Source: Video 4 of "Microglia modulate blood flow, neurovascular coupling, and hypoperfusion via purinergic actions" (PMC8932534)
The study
The authors ask whether microglia, the brain's resident immune cells, take part in blood flow control in mice. They use depletion, P2Y12 receptor blockade and a chemogenetic mouse, MicroDREADD-Dq, in which tamoxifen-induced Cre makes microglia express the designer receptor hM3Dq.

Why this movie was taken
It tests the chemogenetic tool in a dish. Primary microglia from newborn MicroDREADD-Dq pups are filmed by fluorescence. Red is a calcium-sensitive dye (Cal590 AM, brighter when calcium rises); green is a membrane dye (FluoVolt). Left: the cells, with three numbered boxes (red, yellow, blue) and a min:s clock. Right: a plot of 580 nm intensity against time, with traces in the box colours. Marks under the time axis show additions: 1 µM C21 (hM3Dq agonist) at about 2 min and again at about 22 min, then 10 µM ATP at about 32 min. Recorded at 0.25 frame/s for about 43 min; field 150 × 107 µm; scale bar 10 µm.

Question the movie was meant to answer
How, if at all, do calcium signal, cell shape and process movement in these microglia change over the recording and around each addition?

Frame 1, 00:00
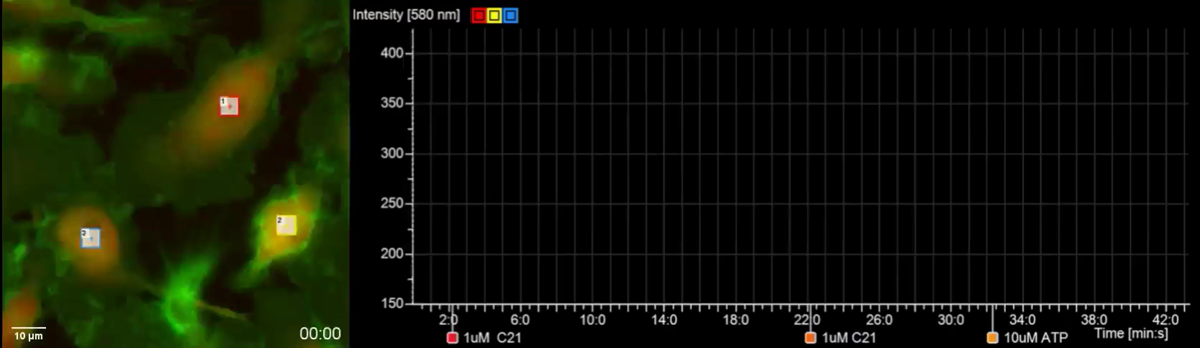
These are cultured primary microglia, the brain's immune cells, which sense their surroundings through surface receptors and reshape actin-rich lamellae and processes in response. Here they should also carry hM3Dq, a Gq-coupled receptor that ignores natural transmitters but answers C21. From other cells, Gq is known to activate phospholipase C, whose product IP3 releases calcium from the endoplasmic reticulum; store-operated entry can prolong the rise. The two C21 doses therefore ask whether the designer receptor works and can be driven again. ATP, a natural danger signal acting on P2Y and P2X receptors, then tests whether the cells' own purinergic signalling still responds.

At this moment, about two minutes before any drug, the cells are adherent and unstimulated. Cal590 gives a modest signal, strongest in the thick cell bodies, and dye volume and loading contribute to that, so it need not mean high calcium. No trace has been drawn yet, so resting stability is unknown. FluoVolt shows varied shapes: cell 1 is elongated, cell 3 has a rounded body, cell 2 is compact with a bright, irregular margin, and a neighbour between cells 2 and 3 bears tapering processes. Thin, ragged-edged lamellae spread between the bodies. Whether these edges are already ruffling cannot be judged from one frame.

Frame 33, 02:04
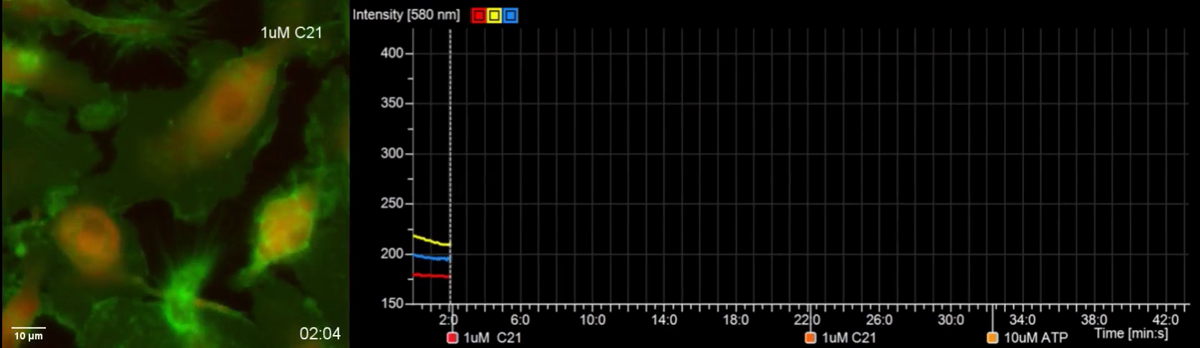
Before any drug acts, the microglia are calcium-quiet but already moving. Cal590 shows no transient in the three cells. It sinks from about 218 to 209 in cell 2, 200 to 196 in cell 3 and 180 to 178 in cell 1, with the fall in cell 2 slowing. Bleaching, dye leakage or settling after handling could each explain this, so it need not mean falling calcium.

Meanwhile, the edges remodel. In the neighbour beside cell 1, a membrane-rich fold shifts to the margin during the first minute, then a rounded lobe pushes into the adjoining gap by 01:48. The thin sheet below cell 1 also advances a scalloped edge between 01:16 and 01:48. FluoVolt probably brightens there because folded membrane stacks up. This is ruffling, probably driven by Rac- and Arp2/3-dependent actin assembly, and it needs no visible somatic calcium rise. Later ruffling alone therefore cannot be credited to hM3Dq. C21 is only now added, and no response is visible yet.

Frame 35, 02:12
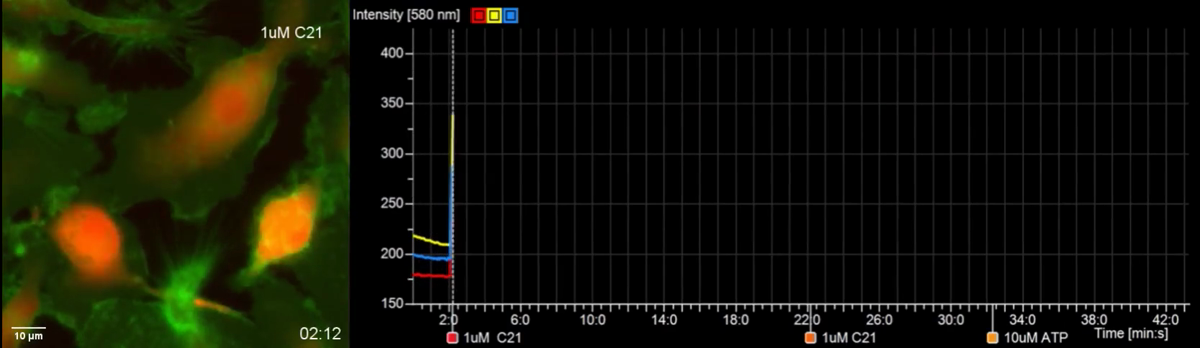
Within 8 seconds of the C21 addition, some microglia leave calcium quiet while others ignore the drug. Cal590 leaps from about 209 to 338 in cell 2 and from 196 to 287 in cell 3. Cell 1 also brightens, though its trace is hidden behind the others above about 190. The slender process beside the unboxed neighbour lights up too; it lines up with cell 3's tail and may be that cell's own process passing beneath. The body at the field edge beside cell 3 and the ruffling neighbour beside cell 1 stay unchanged. This speed fits hM3Dq driving Gq, phospholipase C and IP3-triggered store release, but entry from outside is not excluded. Pipetting, or ATP it releases, should reach all these cells, so the selective response suggests that only some carry enough hM3Dq; no vehicle addition precedes this dose.

The nuclei, no brighter than the surrounding cytoplasm before, now outshine it in cells 1 and 3, so calcium probably reaches the nucleoplasm through nuclear pores. Unequal trace heights may reflect dye loading as well as response size.

FluoVolt, which also responds to membrane voltage, stays level in the thin sheets, so no depolarisation is detected. The margins have barely moved, so the calcium rise comes before any clear shape response.

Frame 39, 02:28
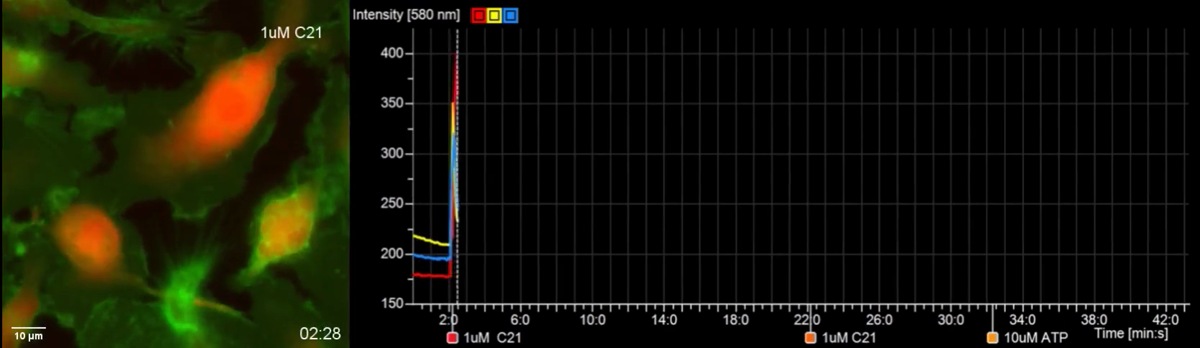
The microglia answer C21 out of step: cells 2 and 3 are already clearing calcium while cell 1 still carries its surge. Cell 2's Cal590 trace tops out near 350, drops to about 268 by 02:20 and reaches 232 by 02:28, not yet at baseline. Cell 3 peaks near 320, then also falls steeply, and the slender process in line with its tail fades. Cell 1 climbs later and higher, to about 400, with signal filling both tapering ends; its nucleus reaches the top of the display range, so how far it exceeds the cytoplasm cannot be read here.

This staggering, and the continued silence of the bodies at the field edge, argue against a field-wide focus or illumination jump. Cell 1 probably reached IP3 threshold later, through lower hM3Dq expression, slower C21 mixing or ATP from its neighbours. The fast fall suggests a brief store release, with SERCA and plasma-membrane pumps clearing calcium as IP3 receptors inactivate, although C21 presumably remains.

FluoVolt-marked margins, including the scalloped sheet, still show no clear shape response.

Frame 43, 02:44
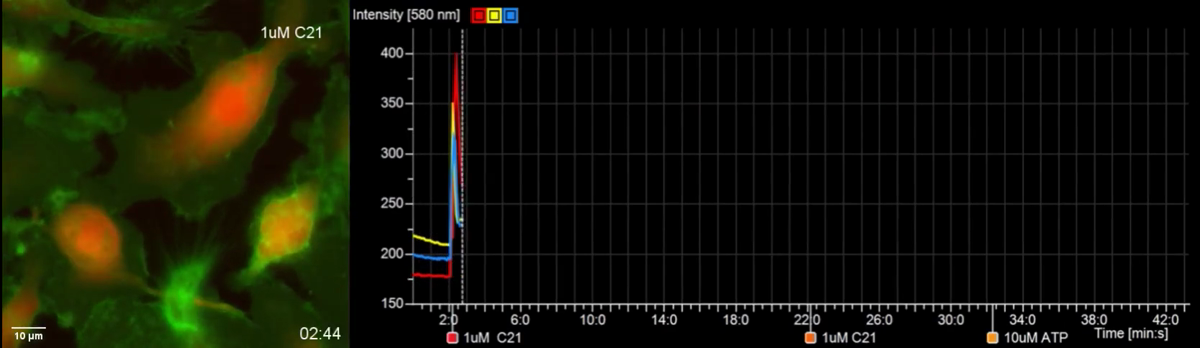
All three microglia are now past their calcium peak, but none has returned to rest. Cell 1's Cal590 trace falls from about 400 to 305 by 02:36 and 268 by 02:44, clearing more than half its rise in about 16 seconds. Its decline is already slowing, and signal drains from its tapering ends. Cells 2 and 3 have stopped falling steeply and level off near 233 and 229, against about 209 and 196 before C21.

This peak-then-shoulder form fits store release followed by a smaller sustained component, probably store-operated entry or continued weak IP3 signalling while C21 remains. Slow final clearance would look the same this early.

In cell 1 the nucleus stands out again as the cytoplasm dims around it. Nuclear calcium probably leaves more slowly, by diffusion through pores to cytoplasmic pumps, though dye distribution could contribute.

The first new protrusions now appear. About 30 seconds after C21, a smooth, rounded lamella starts to fill the notch between the neighbour's body and the slender process, a gap that had held steady at about 70 µm² since the start. Another lobe buds from the sheet beside cell 2 into its gap with cell 1. The timing suggests signalling to actin downstream of C21, but lobes also formed before the drug, so two small protrusions cannot settle it.

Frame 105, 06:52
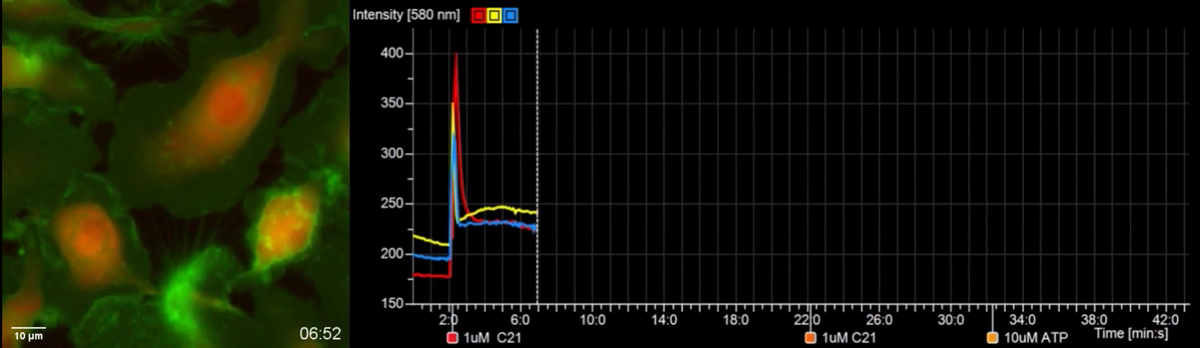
The microglia answer the calcium surge with a burst of spreading while calcium stays above rest. Cell 1's Cal590 trace finishes its steep fall near 232 by about 04:00, then drifts only to about 225, against 178 before C21. Cell 3 stays near 230, and cell 2 climbs from about 233 to 247 before easing to 242. Smaller late climbs occur in the cytoplasm of cells 1 and 3 outside their boxes, which supports calcium entry, probably store-operated, over slow final clearance, though focus or dye redistribution could lift the signal.

Cell 1's nucleus still outshines its cytoplasm, although the two matched before C21. Slow diffusion through pores is unlikely after four minutes; nuclear dye that responds more strongly to calcium is more plausible.

The lamellae begun at 02:30 keep growing. The notch beside the neighbour closes by about 04:00, the sheet beside cell 2 meets cell 1's, and cell 1's own sheet rounds and smooths. Four main gaps between cells, steady near 1,490 µm² before C21 and still 1,470 at 02:52, shrink to about 1,050 by 04:36, then stop shrinking. This probably reflects actin assembly downstream of Gq, though no vehicle addition tests it. Edge turnover then slows to little more than half its pre-C21 rate by 05:00-07:00.

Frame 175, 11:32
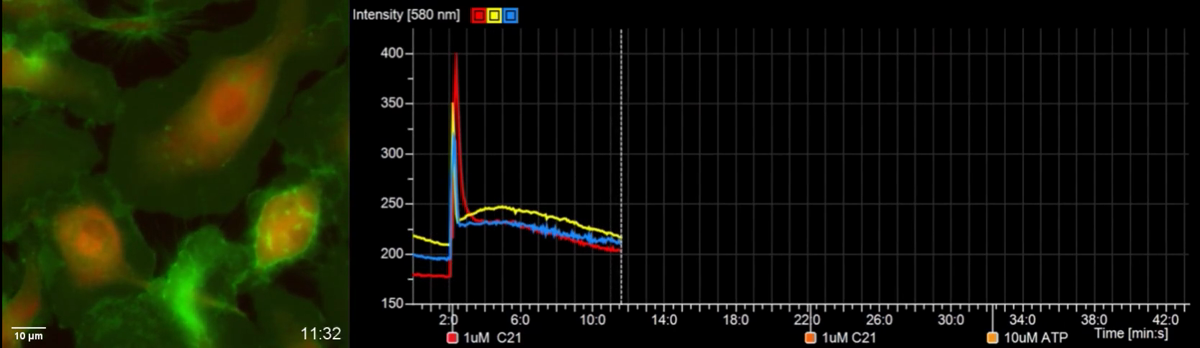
The microglia are slowly letting go of the sustained calcium phase, with no second surge. From 06:52 to 11:32 the Cal590 traces sink from about 225 to 203 in cell 1, 242 to 217 in cell 2 and 228 to 212 in cell 3, still above pre-C21 levels of 178, 209 and 196. Waning Gq signalling, probably through hM3Dq desensitisation, with less calcium entry, would explain this. Cell 1 falls several times faster than before C21, so its earlier drift alone is not enough; cell 2's fall is close to its early drift, so dye loss could explain much of it. Cell 3's trace becomes jagged, but such small jumps could be box noise or moving membrane.

Edges keep remodelling, but more slowly. The neighbour between cells 2 and 3 reshapes its fan and pushes a lamella toward cell 2, partly filling the gap, and cell 2's membrane-rich margin ruffles into folds, while cell 1's body hardly changes. Across the field, the area exchanged between cell edge and bare gap falls to just under half its pre-C21 rate. Actin turnover is therefore quietening after the spreading burst. C21 signalling could do this, but illumination or time in the dish could also do so.

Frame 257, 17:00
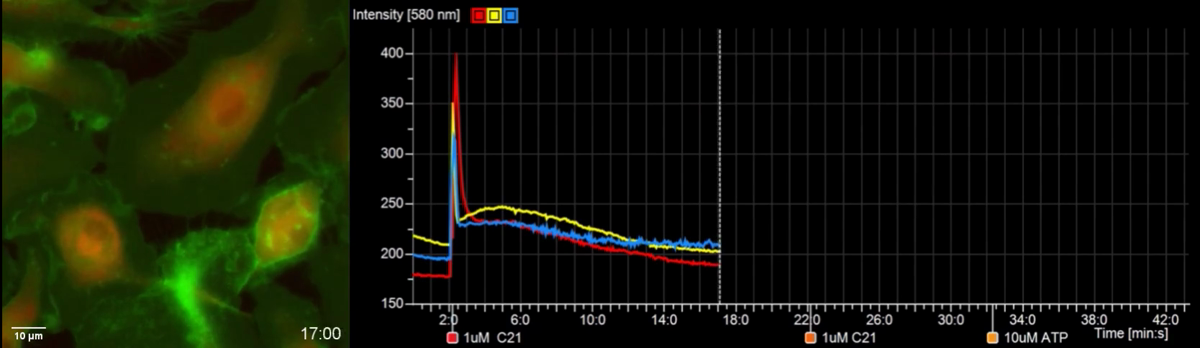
The microglia drift toward a calcium-quiet state before the second C21 dose, without spontaneous transients, but not together. Cell 1's Cal590 trace sinks from about 203 to 189, slowing near the end and still above its pre-C21 178. Cell 3 levels off near 210, and cell 2 slows after about 13:00, reaching about 202, below its starting 209. Dye loss or bleaching has therefore probably lowered the baseline, so pre-C21 values are no longer a fixed zero. Cell 3's plateau could be residual calcium entry or a change in cell thickness or focus.

Membrane remodelling continues without any visible calcium spike, at a little over 40% of its pre-C21 rate. In the sheet left of cell 1, a FluoVolt-bright fold enters from the field edge by about 13:00 and closes into a loop that persists, resembling a circular dorsal ruffle or macropinocytic cup, though uptake is not shown. A second fold, at the margin of the ruffling neighbour, swells by 14:30 and breaks up by 17:00. The neighbour between cells 2 and 3 raises a rounded lobe, then flattens it into a ragged fan by 17:00. This probably reflects local actin turnover; a delayed C21 effect remains possible but unproven.

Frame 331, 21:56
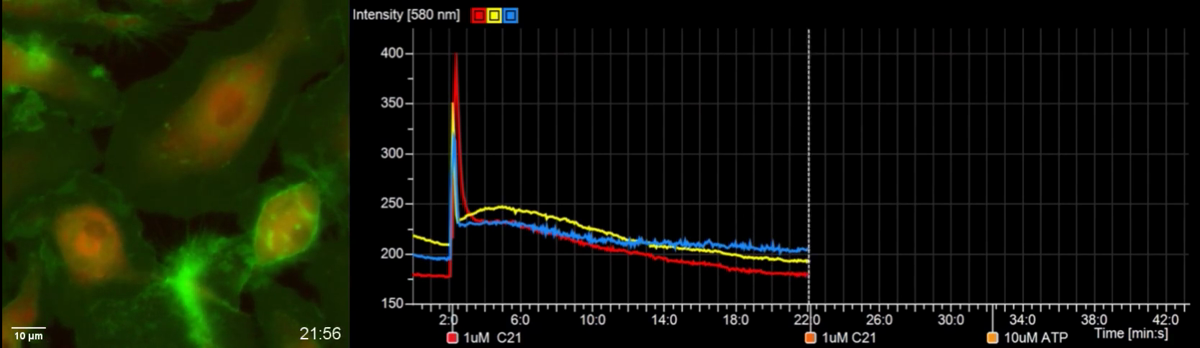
The microglia are now close to a steady, calcium-quiet state, giving the second C21 dose a cleaner starting point. Cal590 falls from about 189 to 180 in cell 1, 202 to 193 in cell 2 and 210 to 204 in cell 3, and the first two flatten over the last two minutes. Cells 1 and 2 steepen together shortly after 17:00, so a small focus shift or dye loss may contribute alongside calcium clearance. Cell 3's brief jumps stay within its noise and are not convincing transients. Whether hM3Dq has regained sensitivity cannot be told from baseline alone.

The neighbour between cells 2 and 3 switches from spreading to withdrawal: its fan narrows, thin spikes are left radiating from it, and the gap between it and cell 1's sheet widens slightly. These may be retraction fibres or filopodia. Left of cell 1, the looped fold enlarges, then breaks into smaller ruffles. Both changes occur without a visible calcium surge. Edge turnover across the field is down to about a third of its pre-C21 rate, so actin remodelling continues at a lower pace.

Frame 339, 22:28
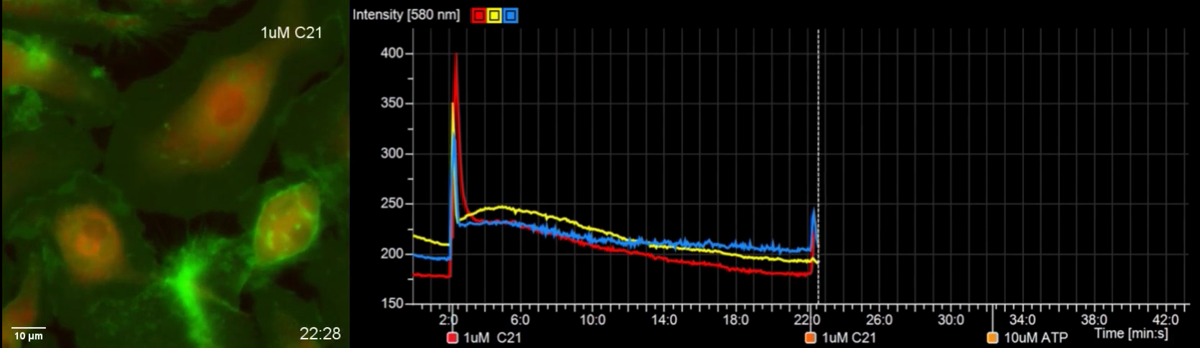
The microglia answer the second C21 dose, but weakly and unequally. By 22:04 Cal590 brightens in cells 1 and 3, most strongly over their nuclei. Cell 3's trace rises from about 204 to 243, then returns almost to baseline by 22:28. Cell 1 reaches at least about 215 from 180 and fades later, as after the first dose. Cell 2 gains only a few units, against about 140 before. The bodies at the field edge again stay silent.

Cell 2's near-silence argues against a field-wide focus shift and is too selective for general dye loss. Probably hM3Dq is desensitised by phosphorylation and arrestin, perhaps internalised, to differing degrees; no washout is shown, so C21 may still occupy receptors. Partly refilled stores could equally limit release. Pipetting remains uncontrolled, but the same selectivity as at the first dose makes it a weaker explanation. A large ATP response in cells 1 to 3 would favour a block at the receptor over empty stores.

FluoVolt stays level, and margins and the neighbour's radiating spikes scarcely change, so neither depolarisation nor a rapid shape response is detected.

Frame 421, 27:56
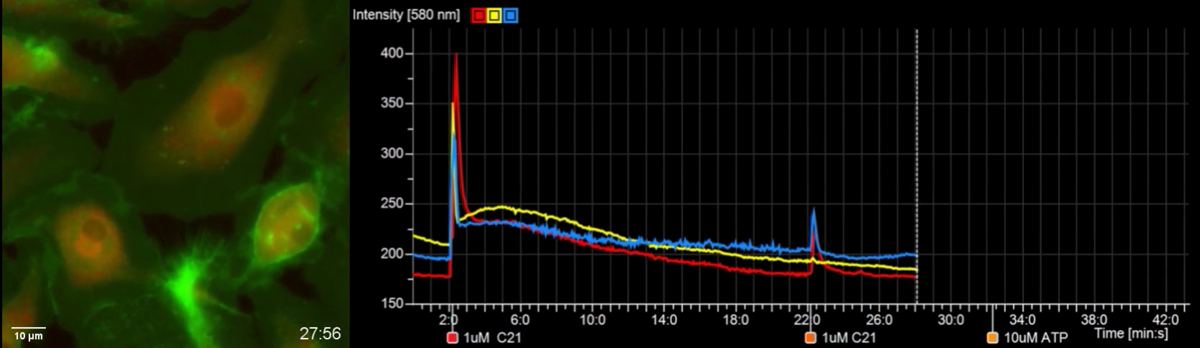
The microglia clear the second C21 pulse without entering another sustained phase or another burst of spreading. Cell 1's Cal590 trace finishes falling by about 24:30, makes a tiny bump near 25:00, and settles near 177, just below its pre-dose 180. Cell 3 sinks from about 204 before the dose to 195, then creeps back to 200. Cell 2 drifts from about 193 to 185 with no delayed response. Without the earlier shoulder, Gq drive was probably too brief or weak to recruit lasting calcium entry, which fits hM3Dq desensitisation but also limited store release. Cell 3's slow rise is too small to separate from focus or thickness changes.

Cell 1's nucleus again only matches its cytoplasm and cell 3's is darker, so nuclear brightness follows calcium and is not just fixed dye distribution.

The four gaps that shrank by more than a quarter after the first dose stay near 740 to 760 µm², so the spreading response is lost along with most of the calcium signal. The neighbour between cells 2 and 3 keeps withdrawing, gathering its radiating spikes into a compact FluoVolt-bright tuft. This continues a retraction begun before the dose, so C21 need not drive it.

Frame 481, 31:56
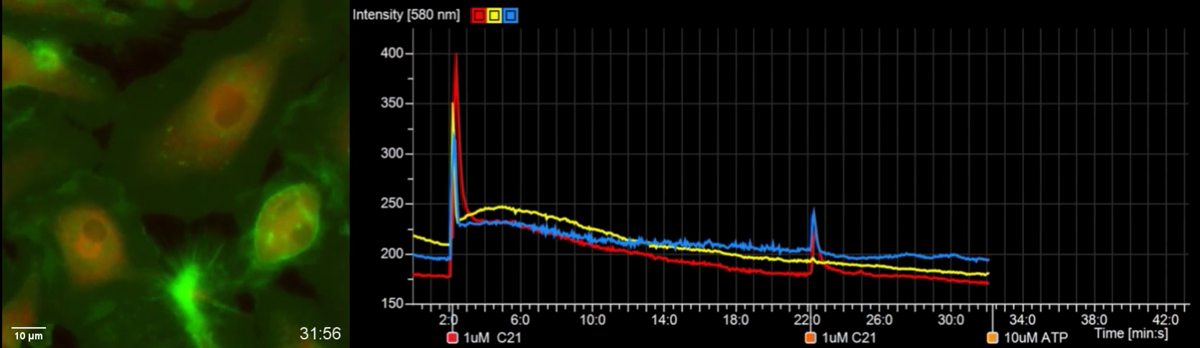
The microglia remain calcium-quiet up to the ATP addition, with neither a delayed C21 response nor a spontaneous transient. Cal590 sinks by a similar five or six units in each cell, from about 177 to 171 in cell 1, 185 to 180 in cell 2 and 200 to 194 in cell 3. All three now sit below their pre-C21 levels, so dye loss or bleaching probably contributes more than further calcium clearance. Cell 3's shallow waves span only a few units over minutes; slow calcium changes or movement in its thickness or focus could produce them. ATP therefore meets a steady baseline, but store filling remains untested.

The edges are now the quietest so far, exchanging area with the bare gaps at about a fifth of the pre-C21 rate. The gaps have halved, but that alone would not explain so large a fall. The neighbour between cells 2 and 3 slows its withdrawal: its FluoVolt-bright tuft narrows slightly but still holds radiating spikes, probably anchored as retraction fibres, though filopodia are possible. Left of cell 1, the scattered ruffles shrink to a thin streak. In the neighbouring body, the FluoVolt-bright spot present since the start now shows a ring-like outline; it may be internalised or dorsal membrane.

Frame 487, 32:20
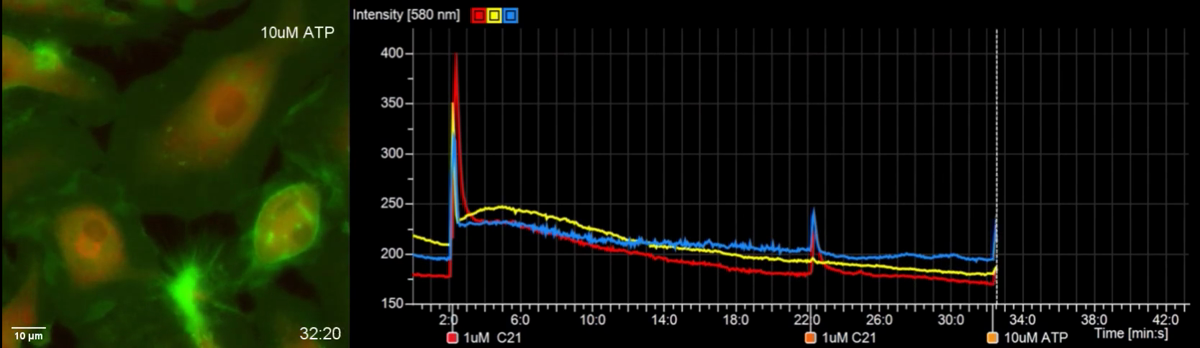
ATP reaches almost every cell within seconds, and the cells that ignored C21 give the strongest calcium response. By 32:04 Cal590 roughly doubles in the field-edge body beside cell 3 and in one at the field edge near cell 2, and rises clearly in the ruffling neighbour beside cell 1; the first has largely dimmed by 32:20. Cell 3 climbs only from about 194 to 234, while cells 1 and 2 gain some 10 to 15 and 7 units so far. The plot lags the pictures slightly, so it cannot show final peaks.

The edge cells therefore had dye and working stores when C21 failed to move them, which fits little or no hM3Dq and strengthens the case for receptor-driven C21 signals. The C21 responders may have partly emptied stores or dampened shared Gq signalling; different purinergic receptor expression is also possible.

FluoVolt jumps by about 13 to 18% at 32:04 across thin sheets, including cell 1's, but hardly in bare gaps. In cell 1's sheet it falls to about 6% by 32:20, while the sheet left of it stays raised. FluoVolt brightens on depolarisation (PMC7322535), and P2X4 depolarises microglia (PMC7540709), so ATP probably opens cation channels even where calcium barely moves. The unequal decay argues against illumination, though pipetting remains uncontrolled.

Margins and the neighbour's spiky tuft show no clear shape response yet.

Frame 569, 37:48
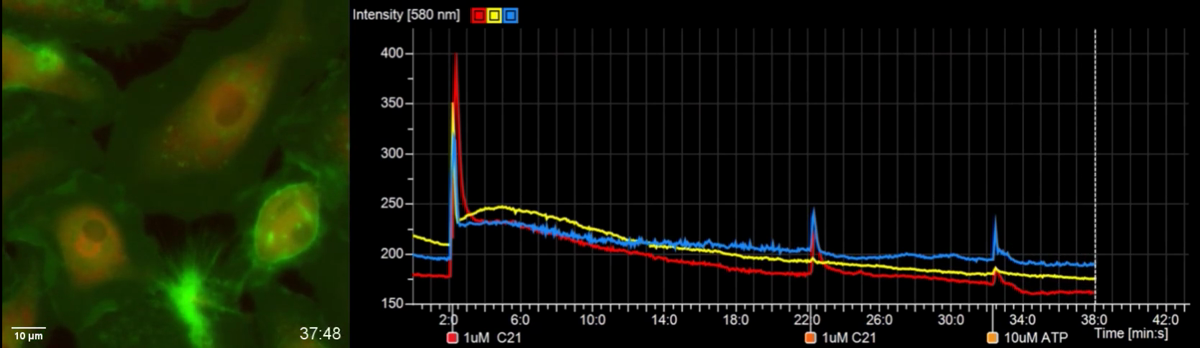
The microglia end their ATP response within about two minutes, and no lasting calcium plateau follows. Cell 3 peaks near 238, a gain much like its second C21 response, drops to about 203, and holds a short shoulder before settling near 190. Cell 1 peaks near 185 and also declines in steps, while cell 2 gains only about 7 units. The shoulders coincide with a FluoVolt rise that lasts until about 33:10 in the sheet left of cell 1 and is gone by 33:24, so channel-driven depolarisation and calcium entry probably continue until ATP is broken down or the channels desensitise.

Cell 1 then undershoots its pre-ATP level, from about 171 to 162 by 34:00, and stays there. That step is too fast for its earlier drift; stimulated calcium pumps, dye loss or a thickness or focus change could cause it.

The neighbour between cells 2 and 3 gives the clearest shape change near ATP. Its FluoVolt-bright tuft, quiet for ten minutes, loosens from about 33:08, broadens and dims by 34:00 to 34:40, then gathers again by 37:48. Its base had brightened in Cal590 just after ATP, so purinergic signalling may have relaxed or flattened it. The other margins show no comparable burst, and the gaps do not close as they did after the first C21 dose.

